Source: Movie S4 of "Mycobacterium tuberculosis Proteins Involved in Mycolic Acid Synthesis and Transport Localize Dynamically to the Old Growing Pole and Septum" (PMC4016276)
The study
The authors fuse fluorescent proteins to Mycobacterium tuberculosis enzymes that make mycolic acids (long fatty acids of the cell envelope) and to a mycolic acid transporter. They express the fusions in the non-pathogenic relative M. smegmatis and film where they are in living, growing bacteria.

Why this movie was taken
It is one of a series with one GFP fusion per movie, plus a GFP-alone control. Here M. smegmatis mc2 155 carries M. tuberculosis KasA, a condensing enzyme of the FAS-II system, fused to GFP and expressed from an acetamide-inducible promoter (0.02% acetamide). Bacteria grow under an agar pad at 37°C; time zero follows about three hours of pre-incubation. Wide-field microscopy. Left panel: bright field (red) merged with GFP (green). Right panel: GFP only; green reports the GFP-KasA fusion. One frame every 15 min; the printed clock runs from 00:00 to 16:30 h. Scale bar 5 µm.

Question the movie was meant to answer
Where in the bacteria is GFP-KasA seen after induction, and does its distribution change as the cells grow and divide?

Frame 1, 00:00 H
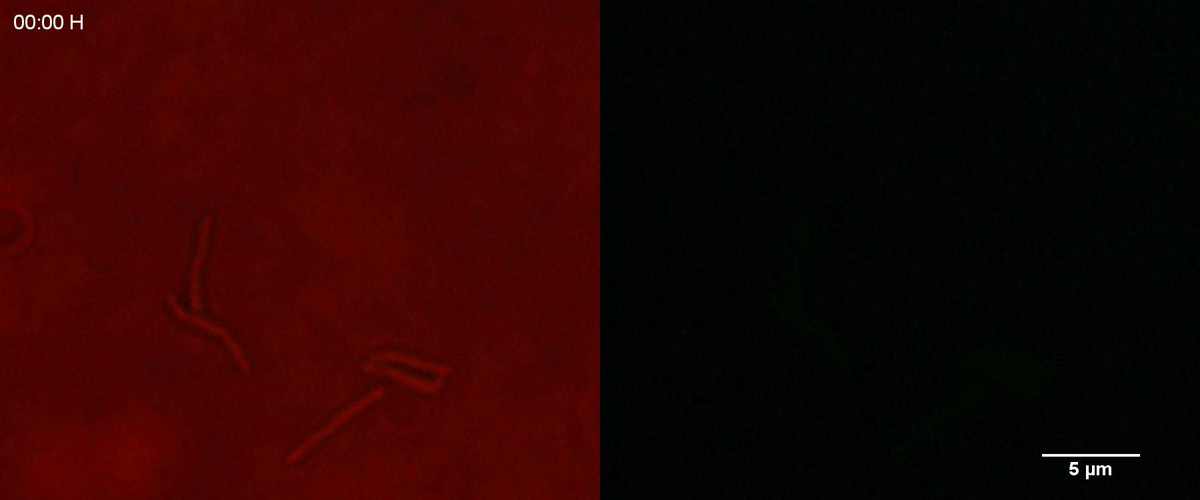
Mycobacteria such as *M. smegmatis* are rods that lengthen by adding new envelope near their poles, not along their sidewalls, and divide by building a septum. That envelope includes an outer membrane of mycolic acids. Their long meromycolate chain is built in the cytoplasm by FAS-II: KasA condenses malonyl units, carried on the acyl carrier protein AcpM, onto a growing acyl chain, and partner enzymes reduce and dehydrate the product each round. After a final condensation with a shorter chain, MmpL3 exports the mycolate as trehalose monomycolate. Because new envelope is needed at the poles and septum, the experiment asks whether KasA gathers there or spreads through the cytoplasm. The native *M. smegmatis* enzyme is presumably still present but unlabelled, so GFP reports only the induced *M. tuberculosis* fusion.

At time zero the population is about five rods, roughly 4–6 µm long. Two meet at an angle and two lie side by side; these may be sisters, since mycobacterial daughters often snap into a V, but no division has been seen here. The cells contain very little detectable GFP-KasA: a haze barely above background follows some rods, without convincing foci. The fusion is probably only starting to accumulate or mature, and autofluorescence could contribute, so its location cannot yet be judged.

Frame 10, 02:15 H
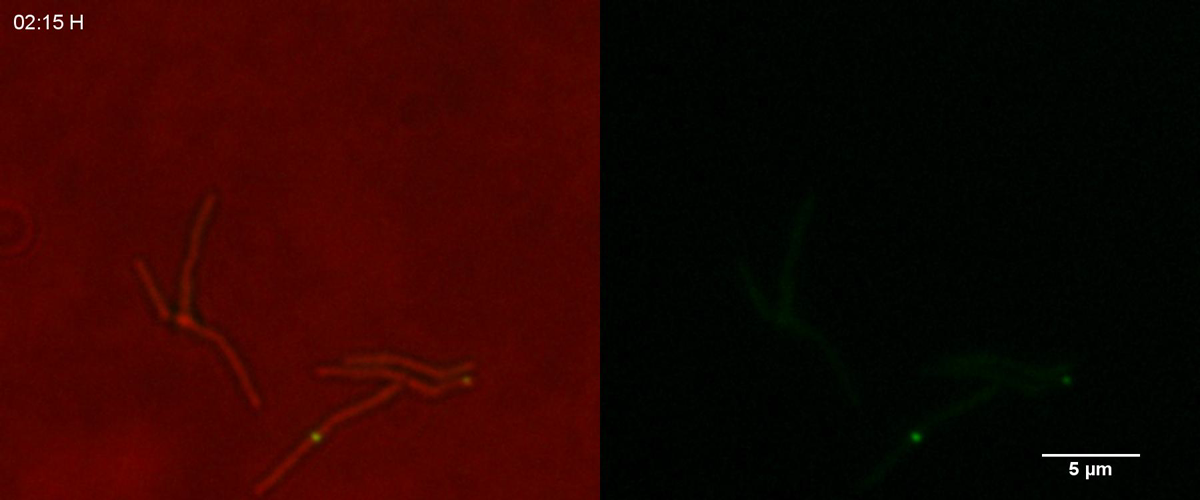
The bacteria are accumulating GFP-KasA while they grow. A dim signal now fills the whole length of every rod, as expected for a soluble cytoplasmic enzyme, and two cells also concentrate the fusion in a compact focus. The lone rod forms one near mid-cell by 00:30, and it persists and brightens as the rod lengthens from about 5.5 to 9 µm. One of the paired rods gains a second at its tip, faint at 01:30 and clear by 02:00.

Mid-cell and pole are the sites of septation and envelope growth, so KasA may be gathering with FAS-II partners where mycolates are needed. However, the other rods elongate without a clear focus, and no septum is visible at the mid-cell spot. Aggregates of overproduced protein can also lodge at poles or between nucleoids, and steady brightening fits either reading.

One rod of the angled pair now bends sharply near the contact point, possibly a division with V-snapping, but separation is not resolved.

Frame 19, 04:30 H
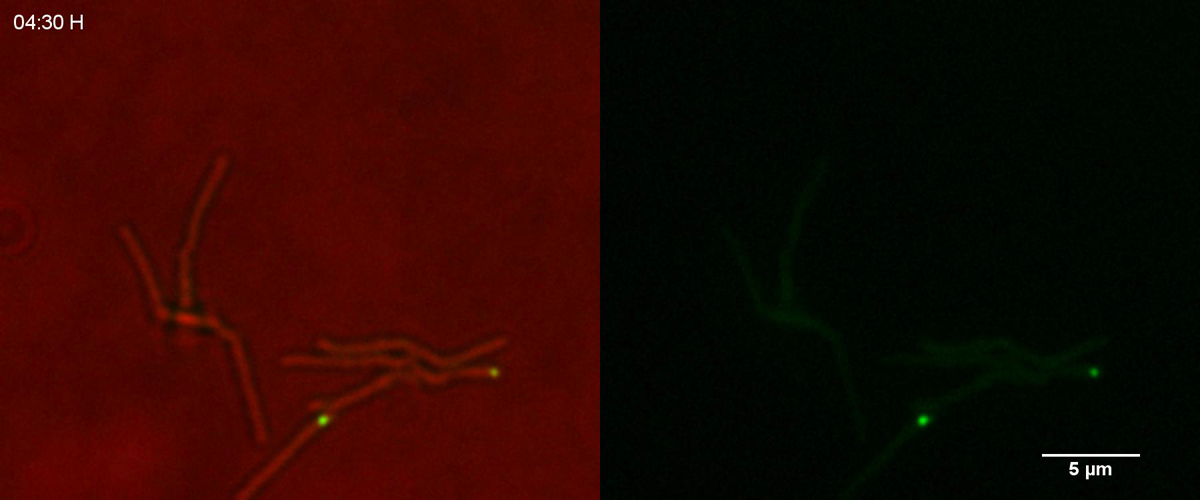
The lone rod divides at its GFP-KasA focus. From about 03:30 to 04:30 the two halves come out of line, and the end of one daughter now overlaps the other as a separate tip. The focus therefore lay at or very near the division site, although no septum was resolved at 02:15. It stays undivided at the new pole of one daughter; the sister has at most a faint glow there. A symmetric septal complex should leave enzyme at both new poles, so this one-sided inheritance leans toward a single cohesive body, such as an aggregate or one-sided assembly.

The other focus stays at its rod's tip as that tip advances about 1.4 µm. This could be a growth-zone complex or inert material carried in the pole cap. Both foci look dimmer from 02:30 to 03:30, largely from defocus, not protein loss.

All rods keep elongating with dim cytoplasmic GFP-KasA, most without foci. In the angled group the bend at the contact point persists, and a second place farther along the same rod, smoothly curved before, sharpens to a corner by 04:30. Either could be V-snapping, but separation is still unresolved at both.

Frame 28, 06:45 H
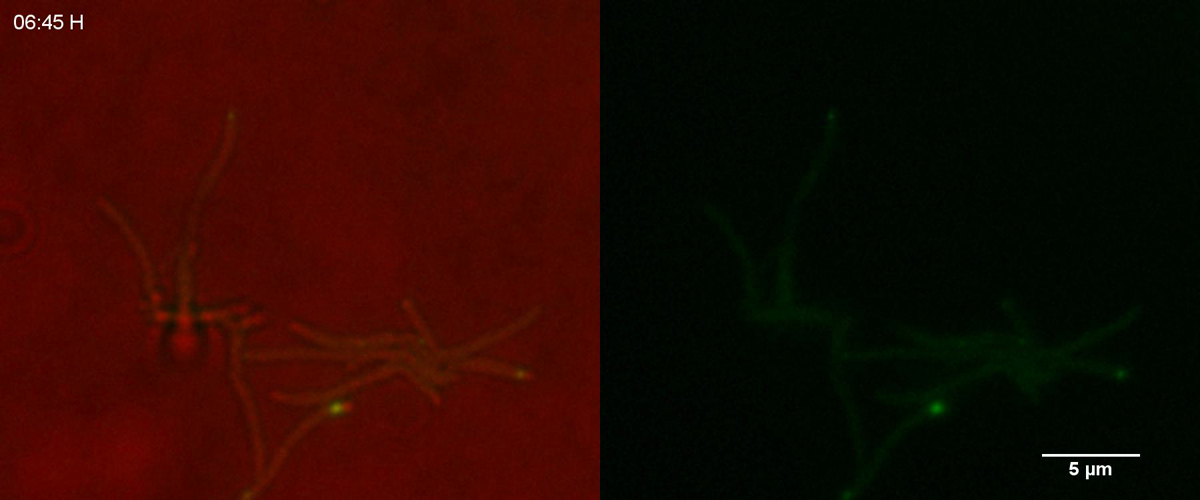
The bacteria are multiplying into a tangled microcolony, and one division now shows faint GFP-KasA at the septal site and then probably at both new ends. At 04:45-05:00 a faint focus marks the crest of the upper paired rod. The rod breaks there at 05:15, and by 05:30 one half has swung sharply upward, as in V-snapping. From 05:45 there are two spots, one at the raised tip and one beneath it, probably at the sister's new pole, though cells overlap there. This is what a shared septal complex would leave, unlike the undivided bright focus.

The angled group divides twice without a visible focus. An end projects past the sharp corner from about 05:00, confirming V-snapping there, and a side step in the upper rod becomes overlapping ends by 06:00. Outer tips advance about 1.7-2.1 µm, close to 1 µm per hour, and rods curve as they push against neighbours.

GFP-KasA still fills every cell dimly, but the angled group's upper rod, previously without a focus, gains a faint spot at its growing tip by 05:45, clearer at 06:45. Another appears on the lone rod's focus-bearing daughter at the field edge. Recurrence at advancing tips favours polar recruitment, though aggregates remain possible.

The two older foci stay undivided. A little cell now extends beyond each, about 0.8 µm at the brighter one; focus drift makes them look dimmer and broader.

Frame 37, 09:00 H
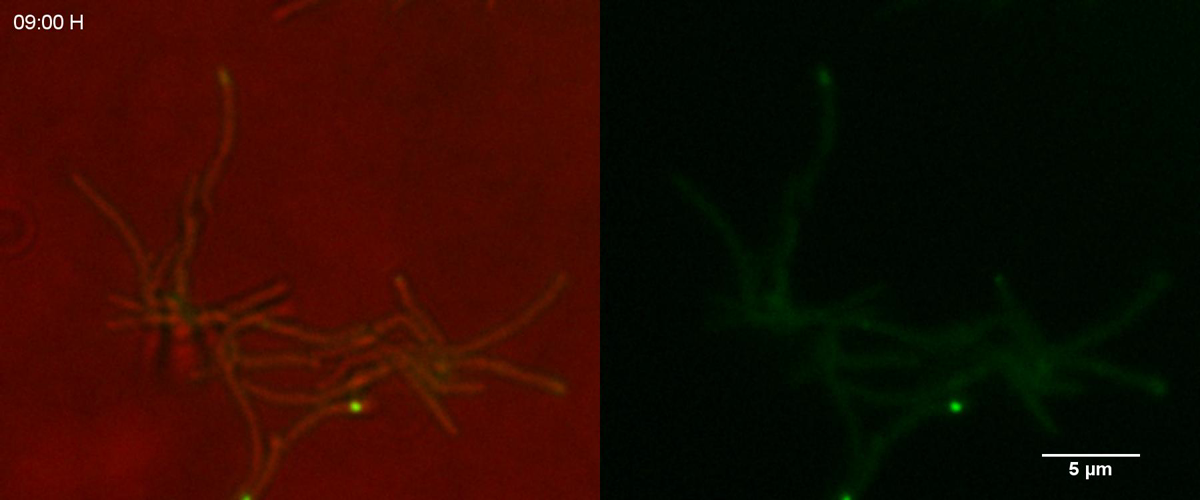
The bacteria keep elongating and dividing, with GFP-KasA still dim along every rod. Free tips advance about 2 µm, again near 1 µm per hour. The angled group's upper rod divides again, farther out than before: it becomes offset partway along by about 08:00 and has overlapping ends by 09:00. No clear focus is visible at this site beforehand, so a bright KasA focus does not seem necessary for division, although a small one outside the focal plane could be missed. The focus-bearing daughter also forms a sharp break by 08:15, probably separating its bright focus from the edge one.

The two older foci travel at different speeds. The paired rod's focus moves about 2.1 µm and stays near its advancing tip, as polar recruitment predicts. The brightest moves only about 1 µm, but so does the end it sits behind, which stays roughly 0.8-1 µm ahead of it. That pole is simply growing slowly. In other *M. smegmatis* cells a new pole lags for about three hours before growing fast (PMC6978421), so slow movement alone does not yet mark this focus as inert. Its flicker is defocus. The short rod that swung upward still carries its tip spot, strengthening the case for polar enrichment, though small aggregates remain possible.

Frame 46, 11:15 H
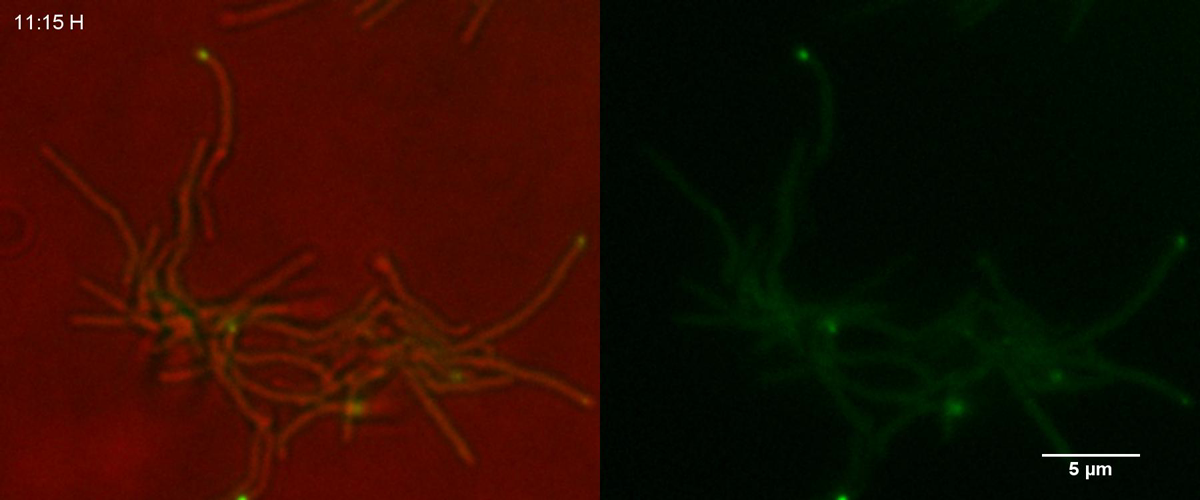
The bacteria keep adding cell at their ends, and GFP-KasA becomes clearer at several advancing tips while staying dim along each rod. The uppermost rod, from the angled group, carries its focus about 1.5 µm outward. The paired group's upper right rod advances about 2 µm and ends with a distinct tip spot, while the paired rod below it still carries its older tip focus. Inside the tangle, a faint focus brightens and moves about 1.7 µm at near the growth rate, probably riding an extending tip, though crowding hides that cell's end.

The brightest focus now parts from its pole. It moves only about 0.3 µm, while the cell end beyond it extends from roughly 1 to 1.8 µm away, the new pole having apparently begun to grow. A growth-zone complex should have followed the tip, so this supports an inert body left behind; its late dimming and broadening look like defocus. Together these suggest two kinds of focus: polar enrichment and probable aggregates.

The left outer tip advances about 2 µm without a visible focus, so bright enrichment does not seem needed for elongation. Below the uppermost focus, two ends without visible foci now overlap by over 4 µm, up from roughly 2 µm, so inner poles probably grow too, with some sliding.

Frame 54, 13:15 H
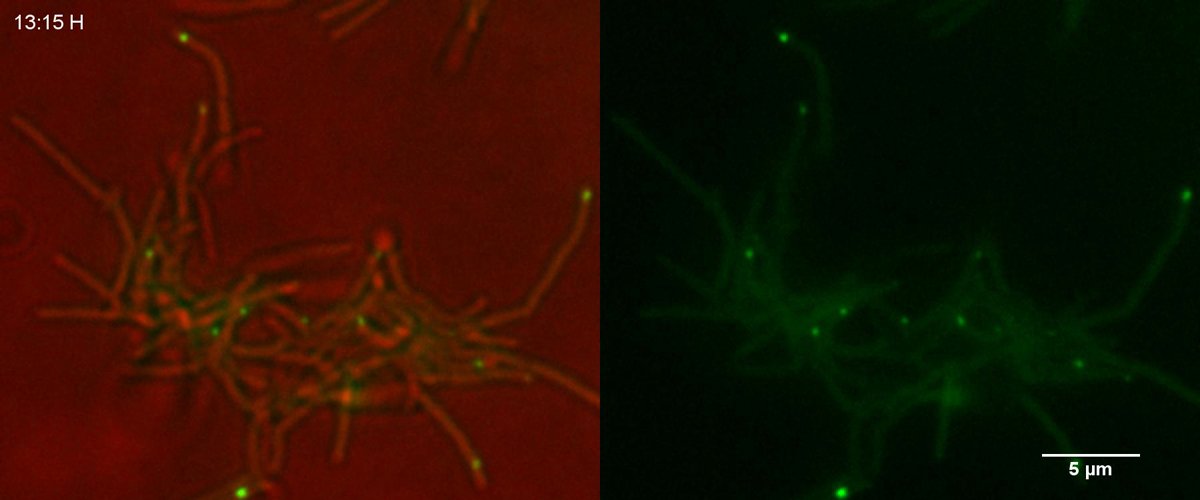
Small GFP-KasA foci prove to be widespread in the microcolony, many of them near cell ends. At 13:00-13:15 sharp spots stand out within the tangle, but the old bright focus blurs in the same frames, so a changed focal plane probably revealed many that already existed, rather than a burst of recruitment. Cells that divide or elongate without a visible focus may therefore still have a small one.

Tip association still holds: the upper right rod advances about 1.9 µm and the uppermost by about 1 µm, each keeping its focus. An end below the uppermost rod, which lacked a visible focus at 11:15, has a tip spot from about 12:30. The lower right rod gains one roughly 1.2 µm behind its tip, so not every focus sits at the extreme end. The left outer tip advances about 1.8 µm without one.

The upper right rod bends to a sharp corner by 13:15, probably V-snapping. At a kink in the uppermost rod, a new end emerges sideways at about 12:15 and extends to roughly 2 µm past it by 13:15. The kink was therefore a division, and the freed inner end has no visible focus.

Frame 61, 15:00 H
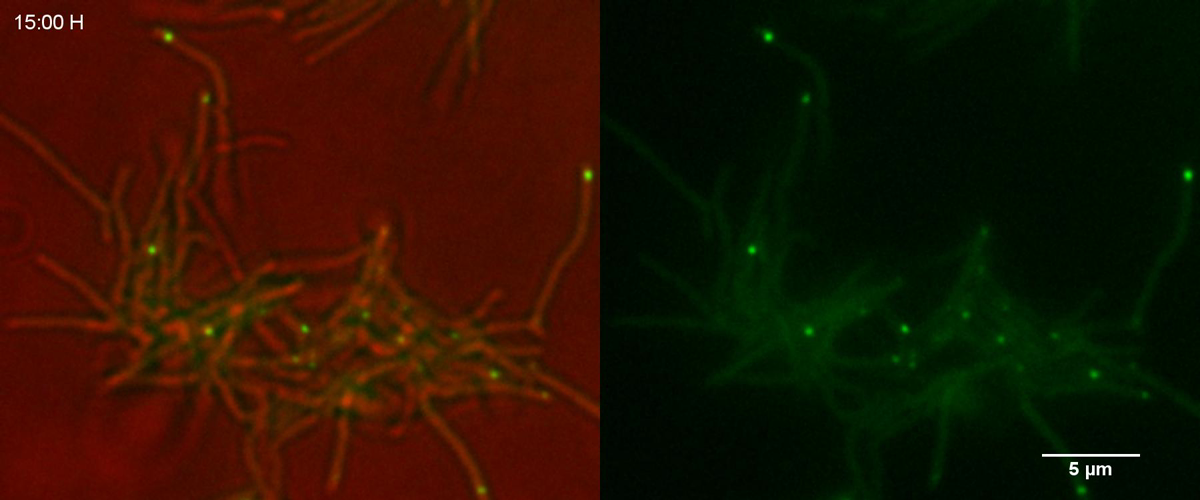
The bacteria keep elongating, and GFP-KasA foci persist at several growing ends. The upper right tip carries its focus about 1.4 µm outward. At its sharp corner the outer cell's inner end pokes past its neighbour from about 14:00, clearly by 15:00, so the corner was a division with V-snapping; no focus is visible at this young pole. The small peak at mid-colony advances about 1.6 µm with a spot at its end, and the lower right rod's focus moves about 1 µm outward while staying behind the tip. The uppermost focus moves only about 0.9 µm, perhaps because that rod is curving or slowing. A left outer rod gains about 1.7 µm without a visible focus.

Inside the tangle, a close group of small foci appears by 14:00 and brightens by 14:45 beside an already sharp one. New accumulation at cell ends is possible, but cells shifting into the focal plane would look the same. Another tangle focus barely moves, fitting a non-growing pole or an aggregate. All signal dims at 13:30-13:45 and recovers, which is defocus, not protein loss.

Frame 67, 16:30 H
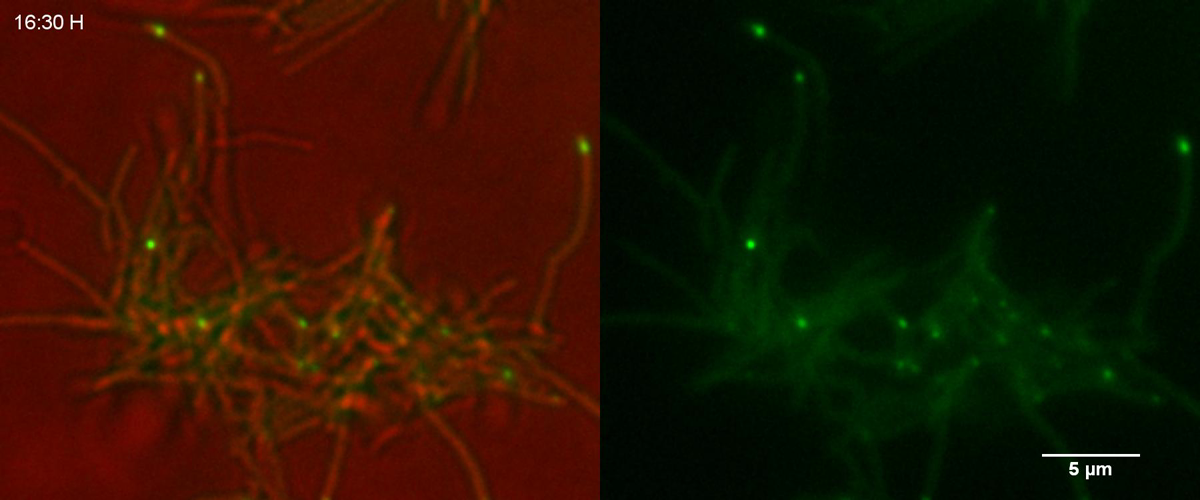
The bacteria are still elongating as the movie ends, and GFP-KasA keeps both distributions: dim along each rod and concentrated in small foci, many of them at growing ends. The upper right rod carries its focus about 1.5 µm outward and the mid-colony peak about 1 µm. The uppermost focus advances only about 0.6 µm, with a little cell extending past it, but the end below it moves about 1.1 µm. The thin rod beside them gains about 1.5 µm without a visible focus.

Inside the tangle, a faint spot brightens from 15:45 into a close pair, while neighbouring foci do not brighten with it. That favours local accumulation, though these cells may also have shifted in focus. Two of the small clustered foci become one by about 15:45, through merging or loss of one from the focal plane.

Overall, the movie supports polar enrichment over a cytoplasmic pool, consistent with FAS-II working near sites of envelope growth. Nearly stationary foci may mark non-growing poles or aggregates; location alone cannot show enzyme activity.

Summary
*M. smegmatis* lengthens at its poles and divides by septation. FAS-II, which includes KasA, builds the long meromycolate chains that the new envelope needs. At 00:00 about five rods contain barely detectable GFP-KasA. By 02:15 the fusion fills each rod dimly, and two rods also have compact foci, one near mid-cell and one at a tip. The mid-cell focus lies at or near a division that separates daughters by 04:30, and it passes undivided to one of them. At 04:45-05:00 a fainter focus marks the upper paired rod just before it breaks there, and by 05:45 both new ends probably carry a spot. Also from 05:45 a focus develops at the angled group's upper tip and stays with it as it grows outward, clear at 09:00 and sharp at 13:15. Growth and division, often with V-snapping, produce a tangled microcolony whose free tips advance near 0.5-1 µm per hour. Small foci appear widespread from 13:00, partly because the focal plane changed. At 16:30 GFP-KasA remains both diffuse and focal, with foci at several growing ends.

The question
The movie answers this partly. GFP-KasA is seen as a dim pool along the whole cell and as foci at some tips, at two division sites, and inside the tangle. Its distribution changes from nearly undetectable (00:00), to diffuse with two foci (04:30), to diffuse with several tip foci (09:00, 13:15, 16:30). Tip foci that travel with advancing ends support polar enrichment. Recruitment to septa has limited support: one division leaves its focus undivided, one seems to share a faint focus between both new ends, and others show none, though small foci can be missed out of focus. In companion movies GFP alone and GFP-KasB stay diffuse while GFP-InhA forms foci, so the tag by itself does not explain the spots. In cells with mCherry-Wag31, faint GFP-KasA spots lie at several Wag31-marked poles. Aggregation remains possible, because misfolded protein also collects at poles in this species (PMC6787098). Location does not show enzyme activity.

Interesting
1. Poles differ. The upper outer tip gains a focus, whereas the left outer tip, apparently also a pole since 00:00, grows without a visible one. Pole age alone therefore may not set enrichment; focal depth is an alternative. Moderate confidence. Test with z-stacks, lineage tracking and a Wag31 marker.

2. Foci behave differently. The early mid-cell focus is inherited by one daughter and stays about 0.8-1 µm behind a slowly growing new pole until 09:00. It then barely moves while that pole extends to about 1.8 µm away (11:15), whereas several tip foci travel outward. The first may be an aggregate and the others growth-zone complexes, although inert material could also ride a tip. Moderate confidence. Test with photobleaching recovery, a chaperone marker such as ClpB, and native-level tagging.

3. Tip foci strengthen over hours while the rods still grow. This could be continuing recruitment as the fusion accumulates, or slow build-up of damaged protein. Low confidence, because focus drifts. Test by washing out acetamide and by blocking FAS-II with isoniazid: regulated assemblies might disperse, whereas aggregates should persist.

